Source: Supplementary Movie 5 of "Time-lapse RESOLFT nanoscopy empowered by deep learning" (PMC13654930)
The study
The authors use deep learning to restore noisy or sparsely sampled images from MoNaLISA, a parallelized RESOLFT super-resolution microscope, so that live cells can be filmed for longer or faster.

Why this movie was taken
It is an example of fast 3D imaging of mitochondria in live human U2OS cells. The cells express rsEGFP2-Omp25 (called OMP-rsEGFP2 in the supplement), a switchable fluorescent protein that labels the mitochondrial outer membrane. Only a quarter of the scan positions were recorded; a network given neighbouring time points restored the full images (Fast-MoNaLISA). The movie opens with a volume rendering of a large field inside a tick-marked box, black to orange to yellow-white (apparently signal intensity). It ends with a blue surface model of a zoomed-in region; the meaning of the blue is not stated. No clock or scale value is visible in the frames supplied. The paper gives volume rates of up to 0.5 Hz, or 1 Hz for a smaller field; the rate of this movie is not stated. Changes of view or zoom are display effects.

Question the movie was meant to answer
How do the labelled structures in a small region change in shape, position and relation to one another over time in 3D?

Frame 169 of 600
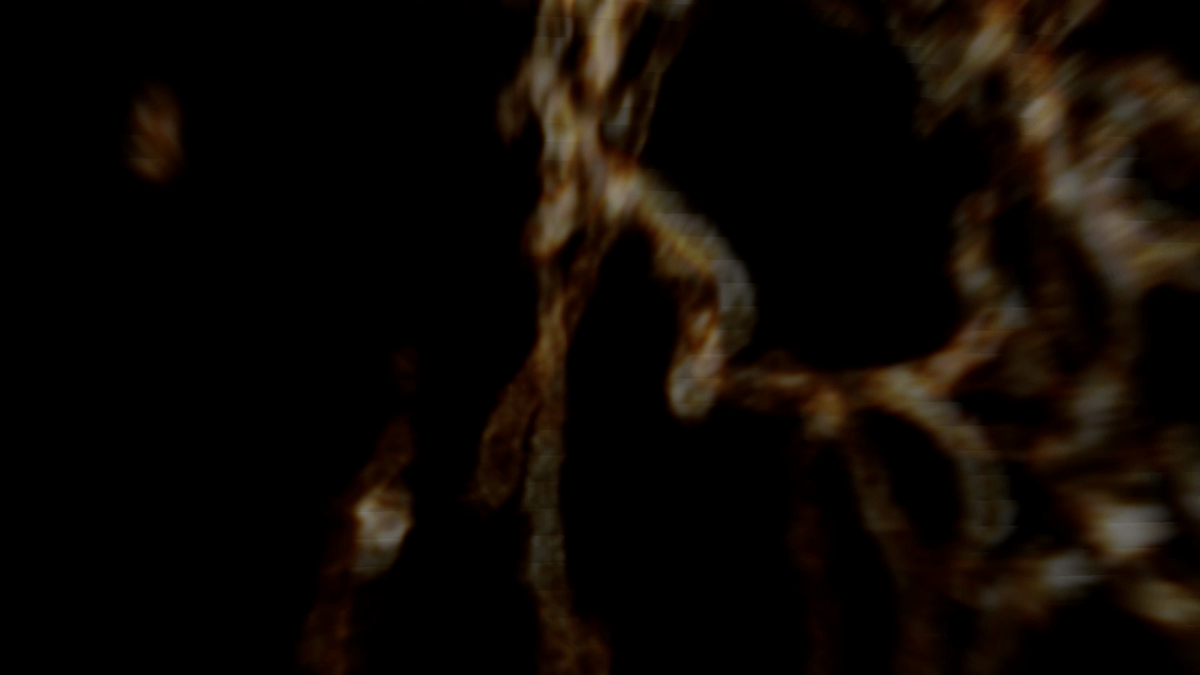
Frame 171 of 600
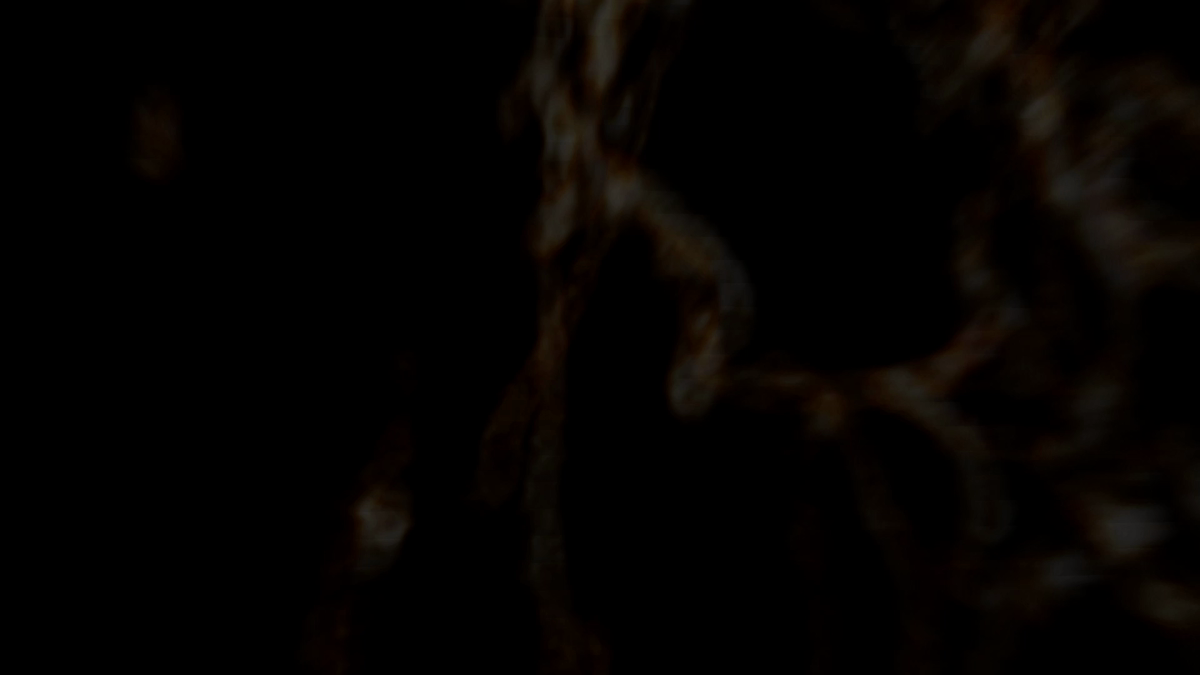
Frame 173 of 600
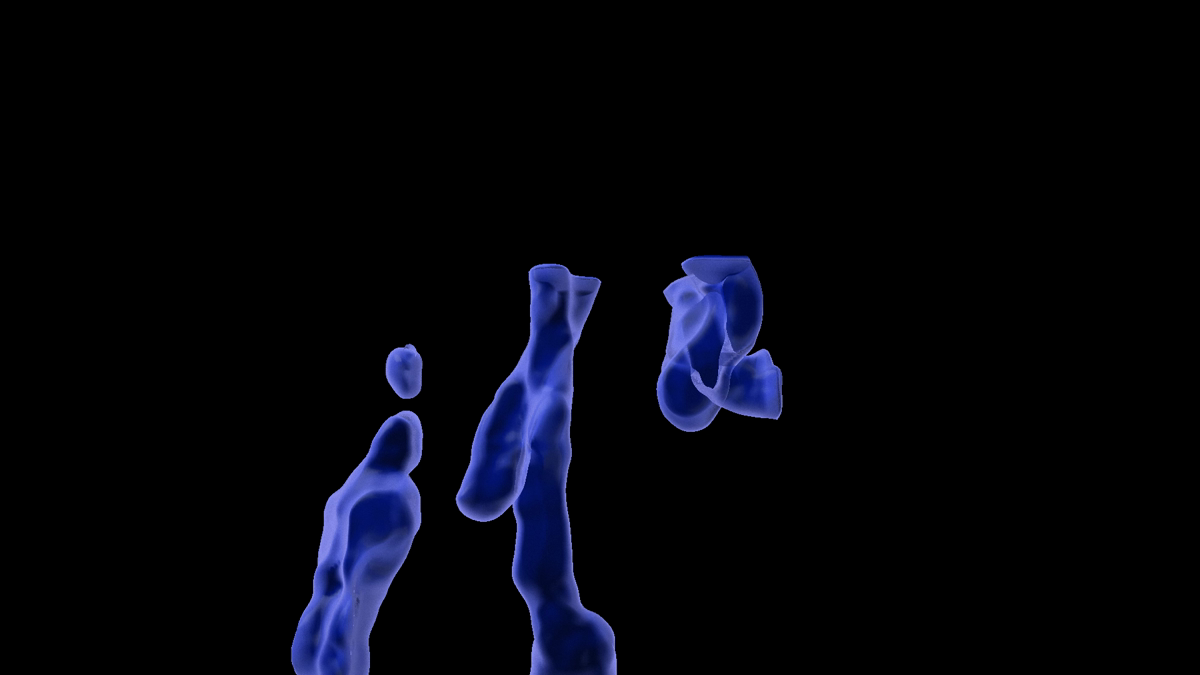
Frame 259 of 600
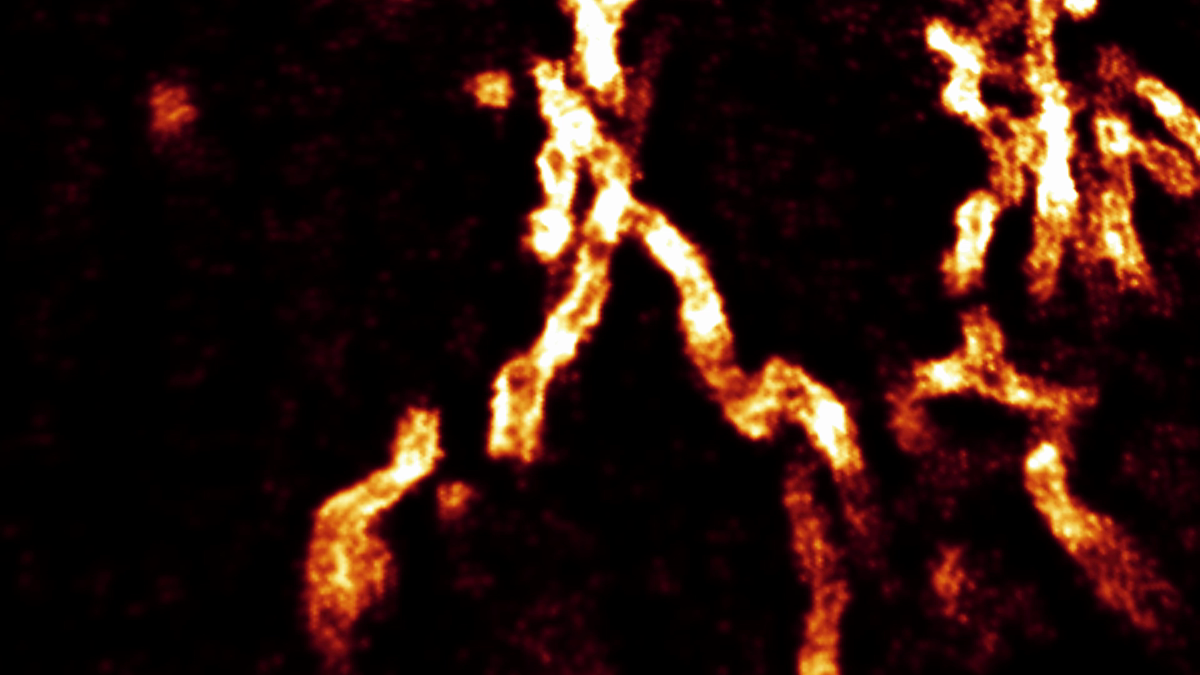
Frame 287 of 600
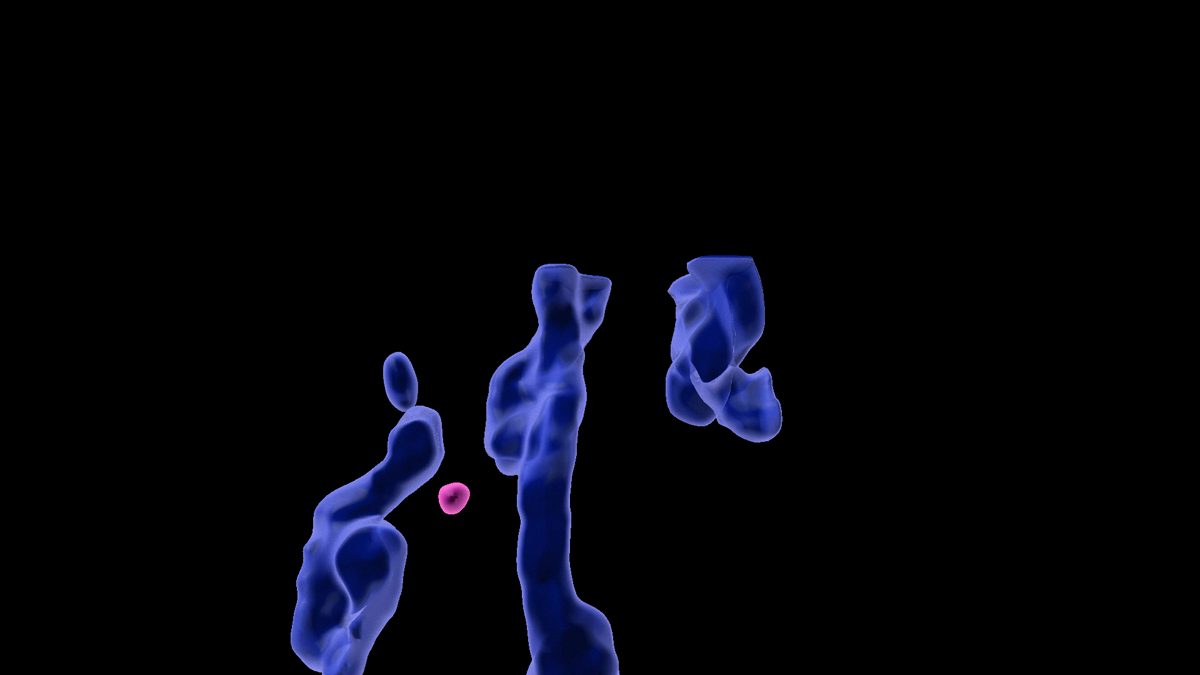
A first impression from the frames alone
A body is left near the retracting limb's former tip and then apparently taken up almost in place by the neighbouring mitochondrion. Seen: the limb's tip flares into a foot (196), carries a bud (212), then is shorter and blunter with a separate body in the gap (229). The body lies close to where the foot reached, so much of the separation comes from limb withdrawal. At 310 the body is gone and the lone mitochondrion has a pointed spur almost at the same spot. The intensity view (259) has a matching faint rsEGFP2-Omp25 punctum. The authors describe vesicles budding out and fusing with another mitochondrion. What seems new is the geometry: the body hardly travels, and the donor retracts while the acceptor is already beside it. Inference: the limb's tip may be held by a contact (ER, cytoskeleton or the acceptor) and pinched off as the limb pulls back. This would be a local hand-over and not vesicle transport.

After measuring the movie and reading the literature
Mitochondrion sheds small body, possibly absorbed by neighbour
In one short sequence a small piece appears to pinch off a shrinking mitochondrial tip and to vanish beside a neighbouring mitochondrion one volume later, which is the event the authors made the movie to show; the proposed "left in place" hand-over fits only partly.

The deciding tests could not be run: raw 3D stacks, a second label and donor-only photoactivation are not available. Two tests that could be run went against a strict "left in place and taken up" reading: the body moved after the bud stage, and the neighbour's spur did not last.

The first reader described a small body left near a retracting mitochondrial tip and taken up almost in place by a neighbour. The sequence is there once, in one cell. The blue model holds each volume for many video frames, so frames 173-310 contain five displayed volumes, and the free body exists in one.

Across them the short limb withdraws, its edge moving from x=455 to 493 px, then 510, and later regrows to 462. A foot appears, then a bud, then a blunter limb with a separate magenta body. The body is labelled signal, 264 against a background of about 21±13, with no bridge to either mitochondrion in the depth shown.

The geometry is half right. The body overlaps the edge of the earlier foot (7 px from its centre). But the bud sat about 38 px away in between, more than a body diameter, so the body then moved outward. The neighbour's surface approaches the body's centre (38.2, 29.0, 18.6 px) and recoils to 37.5 px, which suits contact as well as fusion. A later body beside the same mitochondrion is replaced by a knob lasting two displayed volumes; its donor is not traced.

Movie 4 gives one example of the donor half: a limb-tip bulb pinches off and moves about 0.15 µm while the limb withdraws about 0.5 µm. It is larger, about 0.67 µm by its filled area, and is not taken up. The full sequence recurs in 0 of 2 other movies; Movie 1 was sampled sparsely.

The source paper reports the event. The movie's caption says two vesicles bud out and fuse with another mitochondrion; the Fig. 5d legend says contact, and 5g models it. Fig. 5 itself was unavailable. The authors concede such fusion is undemonstrated. Fig. S16 shows similar bodies beside tips. Beyond the source paper, the closest opened work is tail-autotomy fission, where pulled tubules break or retract; fission then fusion is the commonest paired event in HeLa cells. Left as new is only the remark about donor withdrawal, from one event.

Seen: withdrawal, bud, one-volume body, spur. Inferred: scission, then contact and perhaps fusion. Untested: content transfer and any structure holding the tip.

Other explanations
1) Contact without fusion (kiss-and-run): the body touches, merges only in the surface model, then leaves. For: the spur retracts at TP6; a magenta body is 2.8 px from the lone mitochondrion at TP8 and beside it at TP9-12; repeated contacts in S16. Against: nothing magenta there at TP6-7. About 35%.
2) The body leaves in depth or falls below threshold, and the spur is an unrelated protrusion. For: the lone mitochondrion already had a corner at (445,451) at TP4; protrusions lasting 0.5-2 s are described (S15 legend). Against: the spur is near the right place at the right step. About 20%.
3) The body is not from the limb (a passing vesicle). For: the bud-to-body jump of about 38 px; many small puncta in Movie 4. Against: no separate body in this gap at TP1-3. About 20%.
4) Network artefact (25% sampling restored with temporal context). Against: signal well above background; the authors say loss, not invention, of dim bodies is the main failure. Not testable without raw data. About 5%.
These overlap and do not sum to 100%.

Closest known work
Nearest: PMC13654930 (source, opened): the same event, described as budding and contact/fusion. Left as new: only the remark that the donor limb withdraws as the body appears, with a short path; it is one event.
PMC10998583 (opened, passages): tail-autotomy fission in tdTomato-Omp25 COS-7 cells and others; a pulled thin tubule disconnects or retracts, tension drives matrix-excluded MDVs, and some tubules fuse with another mitochondrion. Same: scission versus retraction at a tip under tension. Differs: thin tail, no immediate uptake of the piece in the passages read.
PMC12796351 (opened, passages): OMP25 STED in live neurons, budding from lateral protrusions through a 72 nm neck, ER at the site. Differs: no uptake shown in the passages read.
PMC4713473 (opened, passages): a plant MDV pinched off the tip of an outer-membrane protrusion. Differs: plant, no uptake in the passages read.
PMC3359327 (opened, passages): fission followed by fusion, including with another mitochondrion, is the commonest paired pattern in HeLa and MEF cells. Differs: whole small mitochondria at 15 s steps.
PMC10157309 (opened, passages): yeast MDVs "seem to fuse" with naive mitochondria. Differs: isolated yeast organelles.

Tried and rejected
Treating 173-310 as a continuous movie: rejected, it is five displayed volumes. Noise punctum: rejected. Visible tether in the insert: none found, but only part of the depth is covered. Strictly static body: rejected by the TP3 bud position. An automated opening filter to isolate the TP3 bud returned nothing, so the bud centre was read by eye. The lone-edge maximum in a check failed from TP5 on (it returned the image background) and was replaced by the a check measure. Movie 5 scale: none found in the frames; distances kept in display px. The 2 s step (0.5 Hz) is likely from the paper but not stated for this movie.

